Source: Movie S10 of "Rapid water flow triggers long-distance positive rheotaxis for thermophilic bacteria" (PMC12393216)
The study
The authors film single cells of the thermophilic, non-flagellated bacterium Thermus thermophilus and related bacteria on glass, with and without water flow, and ask how type IV pili (thin filaments that bacteria can extend and retract) affect their behaviour on surfaces.

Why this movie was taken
It belongs to the comparison across the phylum Deinococcota. The species and strains were chosen because their genomes carry putative type IV pili genes and two or more homologs of pilT (pilus motor ATPase). No water flow is applied here. Cells are seen by phase-contrast microscopy, unlabelled, each kind at its own optimal growth temperature. There are 15 labelled panels. Top row: T. thermophilus HB8, HC11, HB5002, HB27, AK1, TMY. Middle row: T. aquaticus YT-1, T. oshimai SPS-17, M. (Marinithermus) hydrothermalis T1, M. (Meiothermus) ruber 21. Bottom row: Deinococcus soli N5, D. grandis KS 0485, D. radiodurans R1, D. rubellus Ant6, D. radiophilus RBD. The printed clock (min:s) runs from 00:00 to 01:00. Scale bars 2 µm; magnification differs between panels.

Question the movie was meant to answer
Does each kind of bacterium move on the glass surface without flow, and if so, how?

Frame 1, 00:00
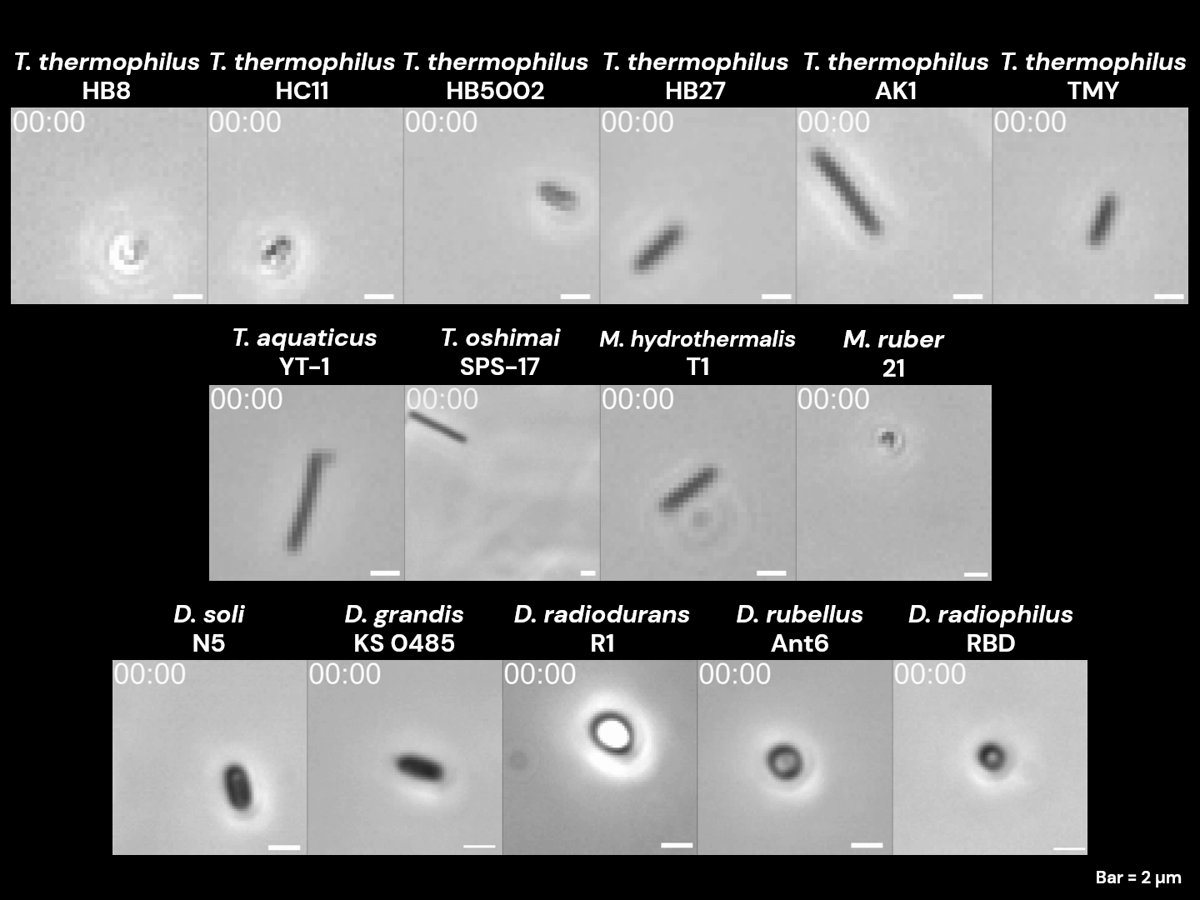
Each panel follows one cell that may haul itself over glass with type IV pili. In well-studied bacteria, an assembly ATPase builds the filament from pilin subunits in the envelope, the tip sticks to the surface, and PilT-type ATPases drive its disassembly, pulling the cell toward the attachment point. In Thermus, pili are known to emerge at the poles, so which pole is anchored, and whether the rod lies flat or stands, should shape how it travels. With no flagella and no flow here, sustained displacement would point to pili, while small jitter could be Brownian. The genomes predict the machinery in all 15 kinds; the test is whether each one uses it.

At the start, the cells differ in posture. HB27, AK1, TMY, T. aquaticus, T. oshimai and Marinithermus lie along the glass as full-length rods. HB8, HC11 and M. ruber appear as compact, ringed spots, probably rods standing on one pole and seen end-on; HB5002, short and blurred, is perhaps tilted. The hooked end of T. aquaticus may be a bend or an adjoining cell. D. soli and D. grandis are short rods, whereas the other Deinococcus are rounded, so posture is harder to read in them. One frame cannot yet show who moves.

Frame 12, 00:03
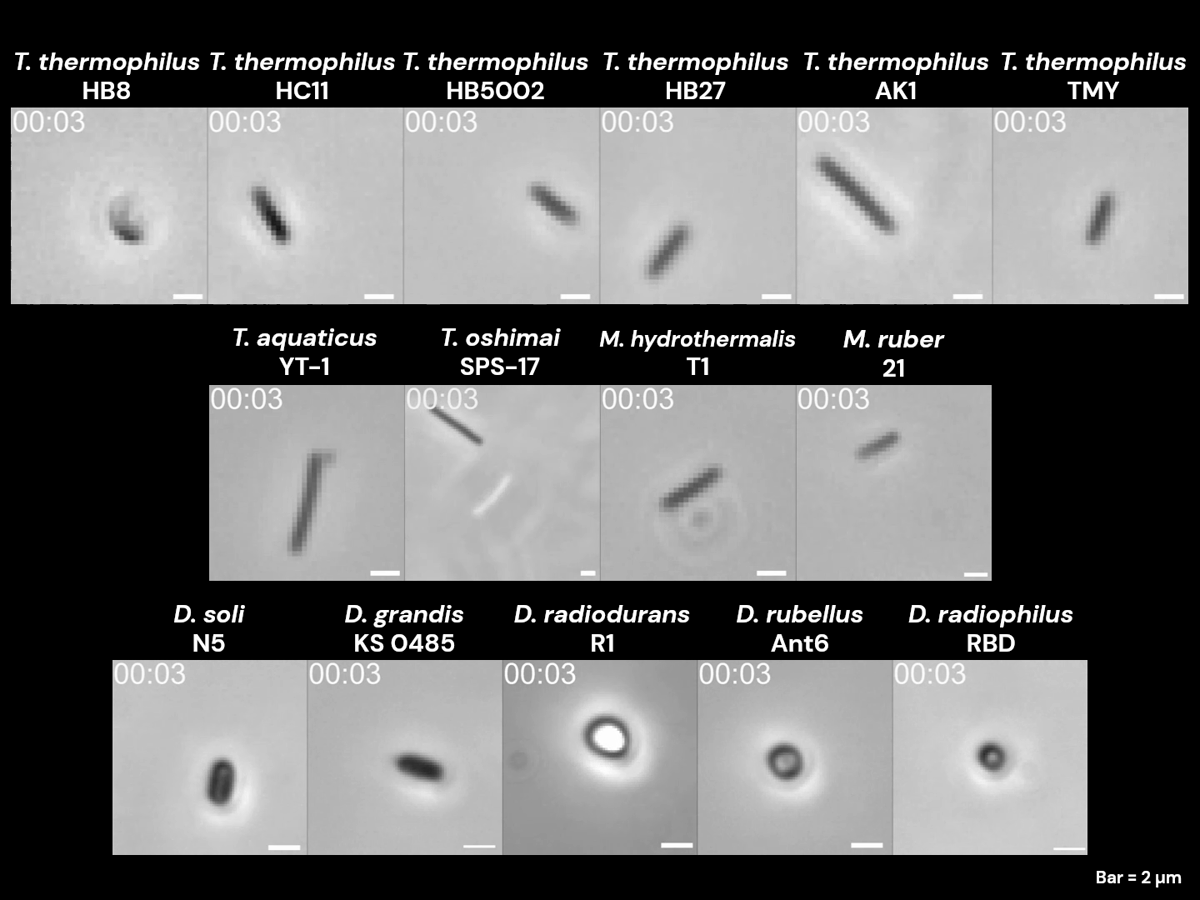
Several cells are changing how they hold the glass, consistent with attachment at one pole leaving the other free to swing. HC11 goes from a ringed, end-on spot to a full-length rod by 00:02, and M. ruber has laid down by 00:01 and then pivots through a wide angle. HB5002 lengthens and sharpens as it settles flat. These changes support the earlier reading that the compact spots were standing rods.

HB8 stays largely upright while its image shifts 1–2 µm, tilting by 00:03. Much of that is the raised body leaning over its foot, so travel while standing is not yet shown. T. oshimai advances by roughly 2–3 µm while lying down, and AK1 and HB27 shift less and turn. D. soli turns and moves about 1 µm, too little yet to exclude Brownian motion on a loose tether. T. aquaticus, Marinithermus, D. grandis, D. rubellus and D. radiophilus hold their places; TMY and D. radiodurans barely shift.

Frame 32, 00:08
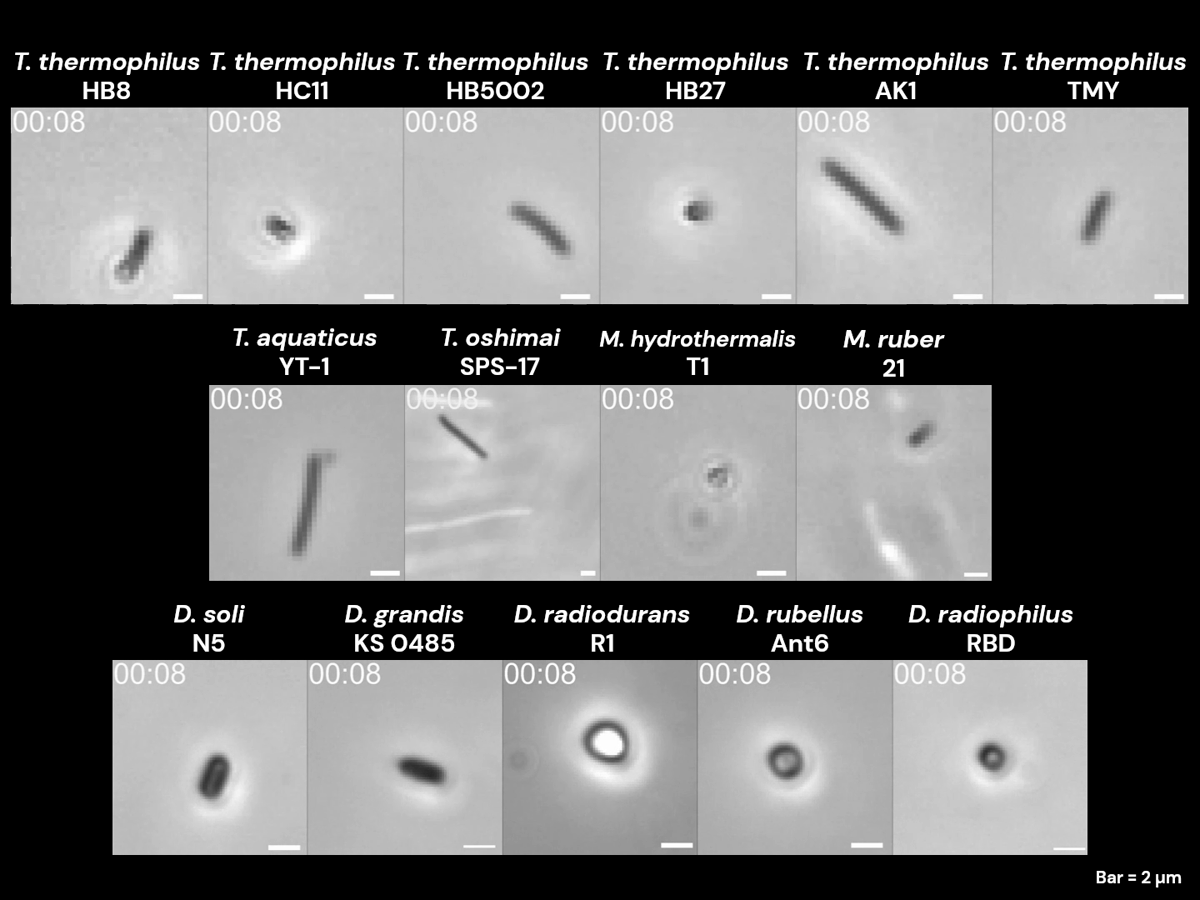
Several rods are releasing one pole from the glass and rising onto the other. Marinithermus, which had held still, shortens from 00:04 and by 00:06 is an end-on spot where one end of the rod had been, so that pole stayed anchored. HB27 turns, foreshortens stepwise and stands by 00:08 about a micrometre beyond its leading end; HC11 tips up on the pole it has held since 00:02. Probably pili at the far pole let go while those at the anchored pole pull it tight.

HB8 flaps: its sharp, glass-side end stays within about 1–1.5 µm from 00:05 while the raised body swings from side to side and tips between standing and tilted. In T. thermophilus such flapping of vertical cells is attributed to the two retraction motors, PilT1 and PilT2, whose pili pull unequally (PMC12024867). M. ruber likewise swings about one pole that shifts under 1 µm after 00:04, and HB5002 repeatedly foreshortens while its held pole creeps about 1.7 µm.

T. oshimai slides on about 1 µm by 00:06, then shifts a similar distance sideways as out-of-focus cells sweep past above. D. soli only rocks; AK1, TMY, T. aquaticus and the other Deinococcus stay essentially in place, leaving pilus activity there unresolved.

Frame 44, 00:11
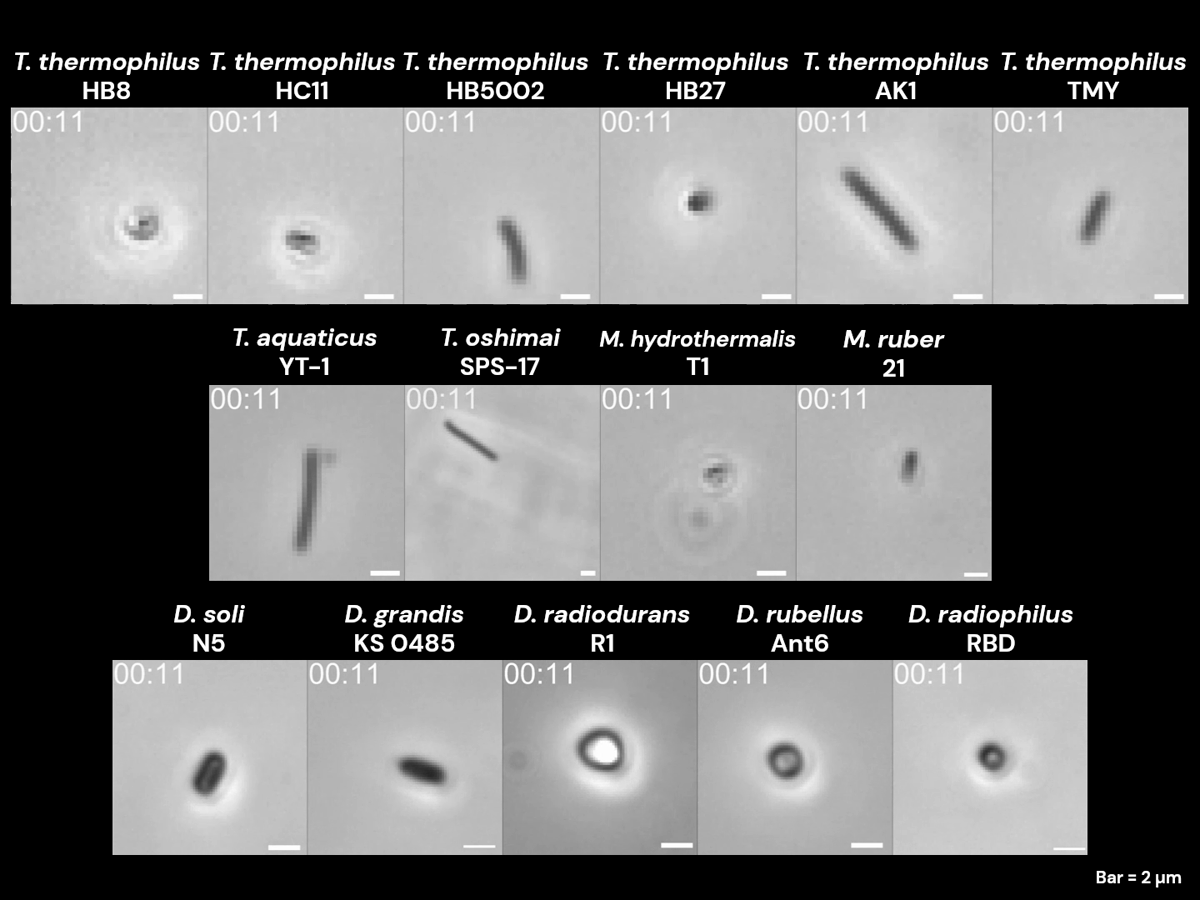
Several cells now show the two movements expected of pili pulling from different places: being towed lengthwise and swinging about a pole. AK1, which had looked nearly parked, advances about 1.4 µm along its own axis in small steps while staying flat, probably because pili at its leading pole reel it forward. That is near 0.45 µm/s, close to the 0.4 µm/s known for crawling T. thermophilus, whose single pili retract much faster, near 3 µm/s (PMC12024867).

M. ruber flips over its held pole between 00:08 and 00:09, throwing its free end to the other side while that pole moves only about 0.4 µm, so the cell hinges rather than jumps. HC11 also leans across to the opposite side of its foot without lying down. HB8 rises from a tilted rod to an end-on spot by 00:09, then its image drifts back about 1.5 µm, which may be leaning as much as creeping. HB27 creeps less than 1 µm. HB5002 and T. oshimai mainly pivot, swinging one way and then back, as if tension shifts between pili.

Marinithermus stays standing; TMY, T. aquaticus and the Deinococcus show at most sub-micrometre rocking, which does not require pili.

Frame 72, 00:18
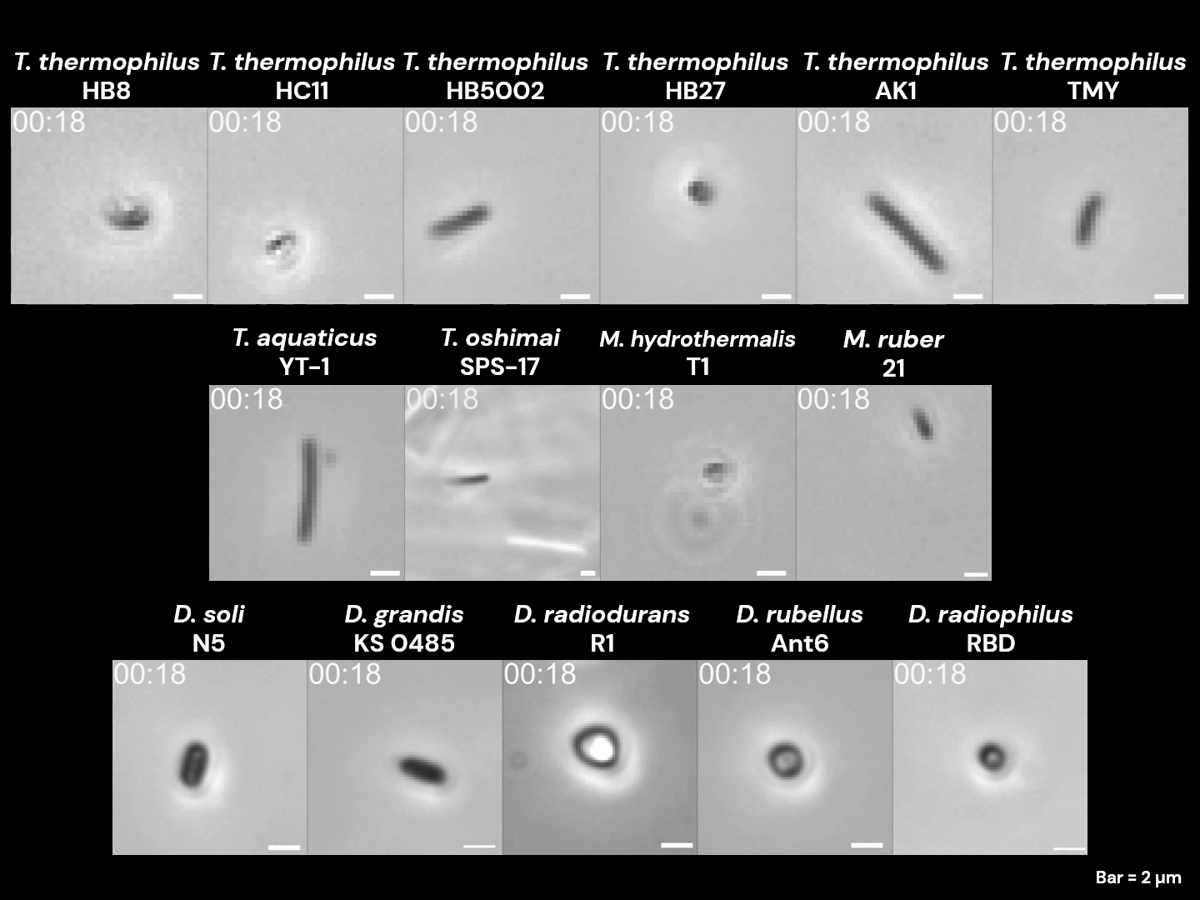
The *Thermus* and *Meiothermus* rods keep moving by letting one pole swing while the other holds, with long stalls and then quick turns. HB8 cycles between standing and lying within one to two seconds. HC11 lies down, then stands again by 00:18 within about 1 µm of the pole it had kept down. HB5002 foreshortens, then swings steeply around one pole by 00:18, and that is the pole it has held since the start. *T. oshimai* does likewise: one pole shifts only about 2–3 µm while the other sweeps several, though jostling by nearby out-of-focus cells could contribute.

*M. ruber* reaches full length at 00:15–00:16, stands at 00:17 within about 1 µm of the pole that has been its hinge since 00:04, and tips out the other way by 00:18. Repeated use of the same pole suggests that active pili are concentrated there; biased activity at one pole is the proposed reason *T. thermophilus* stands (PMC12024867).

AK1 pauses until 00:15, then slides about 2.2 µm lengthwise in three seconds, probably reeled in by pili at its leading pole.

*T. aquaticus* creeps under 1 µm past a stationary spot, which is therefore a separate object, not a bent end, and shows that this rod does move, slowly. *D. soli* drifts about 1 µm, still ambiguous. HB27 and *Marinithermus* stay upright; TMY and the other *Deinococcus* hardly move.

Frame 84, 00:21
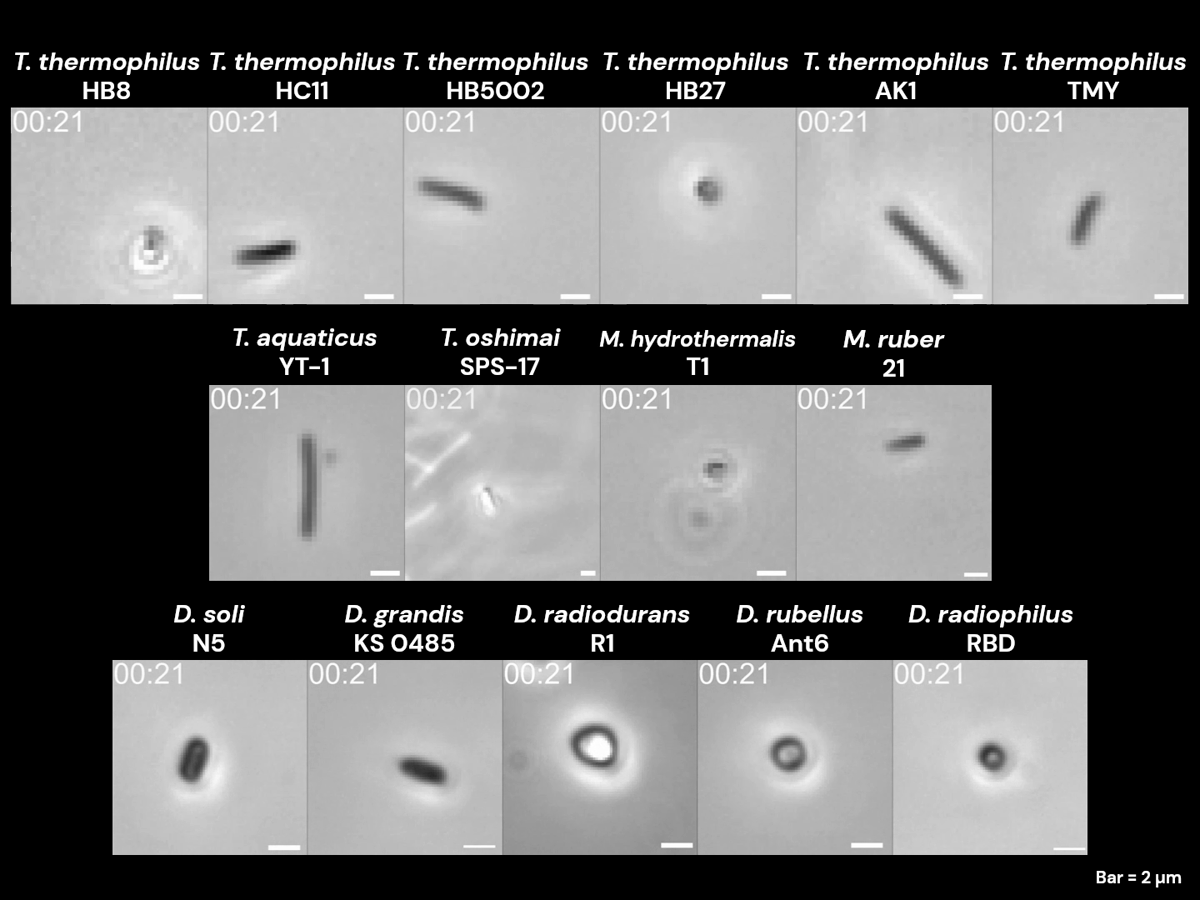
The *Thermus* and *Meiothermus* rods keep using one held pole as a pivot, and standing up serves as an intermediate for turning. *M. ruber* shortens to a compact spot at 00:19, then lies down by 00:21 almost crosswise to its former axis, one pole shifting by less than 1 µm. HC11 topples within a second from where it stood and then flattens to full length. A blurred cell passes as it falls and could have nudged it, but HC11 stays down afterwards, so new attachment along the rod or at its far pole probably holds it.

HB5002 sweeps one pole about 3 µm around the other, foreshortening midway. HB8 flaps from one side of its foot to another: its sharp end shifts about 1.5 µm while the raised end swings farther. AK1 slides another 1.6 µm lengthwise while flat, so pivoting and reeling-in continue side by side in different cells.

*T. oshimai* abruptly shortens and turns bright by 00:21, probably because it rears up out of focus, held by one pole or briefly detached.

HB27 and Marinithermus remain upright; the others barely move.

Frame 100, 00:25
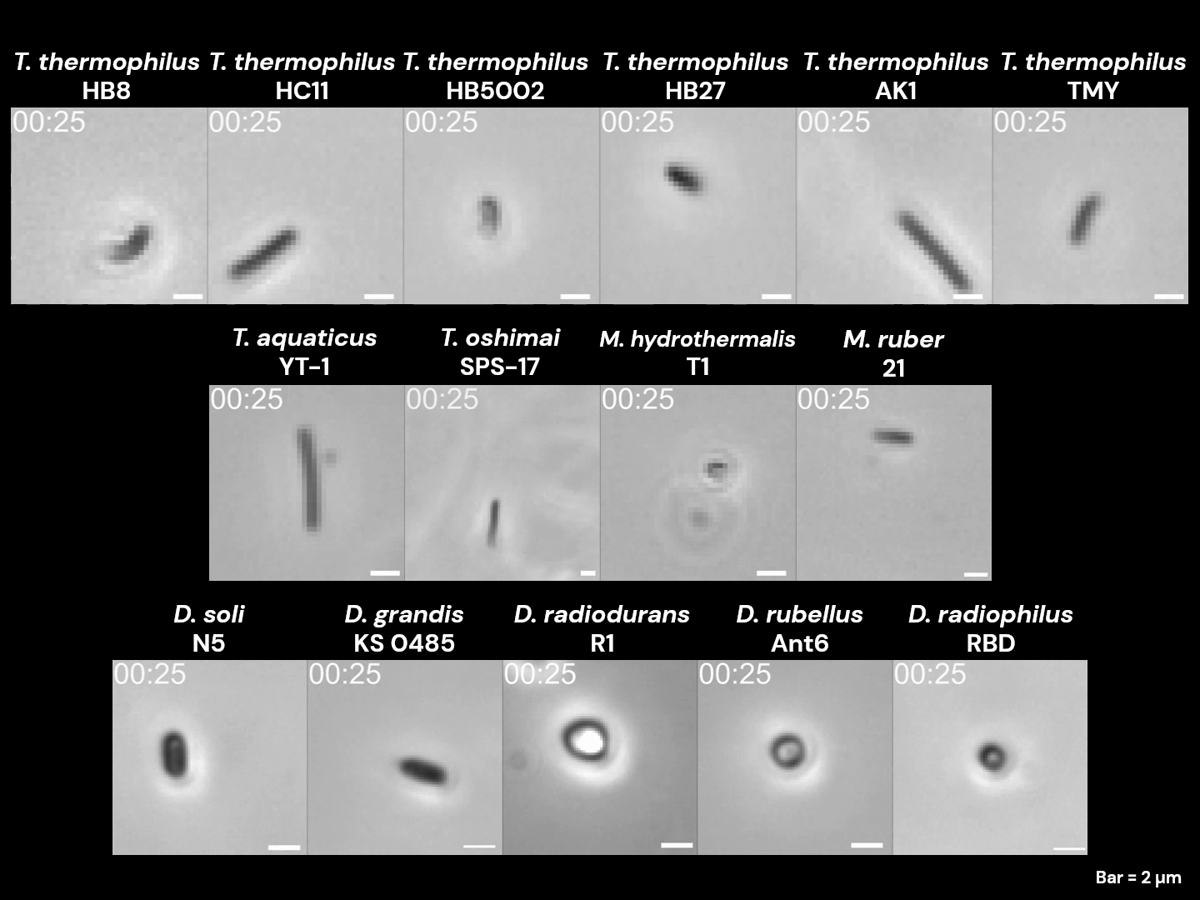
The *Thermus* and *Meiothermus* rods keep turning by loosening one pole. HB27, upright since 00:08 though creeping about 1.5 µm, begins tipping by 00:22 and lies obliquely by 00:25, so the standing posture was reversible. *M. ruber* foreshortens, swings steeply out on its usual held pole, shortens again and returns nearly crosswise within three seconds, that pole staying within about 1 µm. Opposing pili winning in turn would produce this. HB5002 pivots about one pole by 00:23 but stays tilted, the other pole probably still unattached.

HB8 keeps flapping: the body swings up over its foot by 00:22, pauses nearly upright, then leans back and tilts by 00:25, its sharp end moving back and forth within about 2 µm. HC11 lengthens further, so it was not fully flat at 00:21, then rotates by 00:25.

*T. oshimai* is dark and in focus by 00:22 and lengthens afterwards, one end near where it had lifted. That favours a tether held by one pole over complete detachment.

AK1 slows to under 1 µm, and *T. aquaticus* creeps about 0.5 µm while turning slightly. *D. soli* shifts about 1.3 µm and rotates, and *D. radiodurans* shifts about 0.7 µm; loose tethering could explain both. The others hold still.

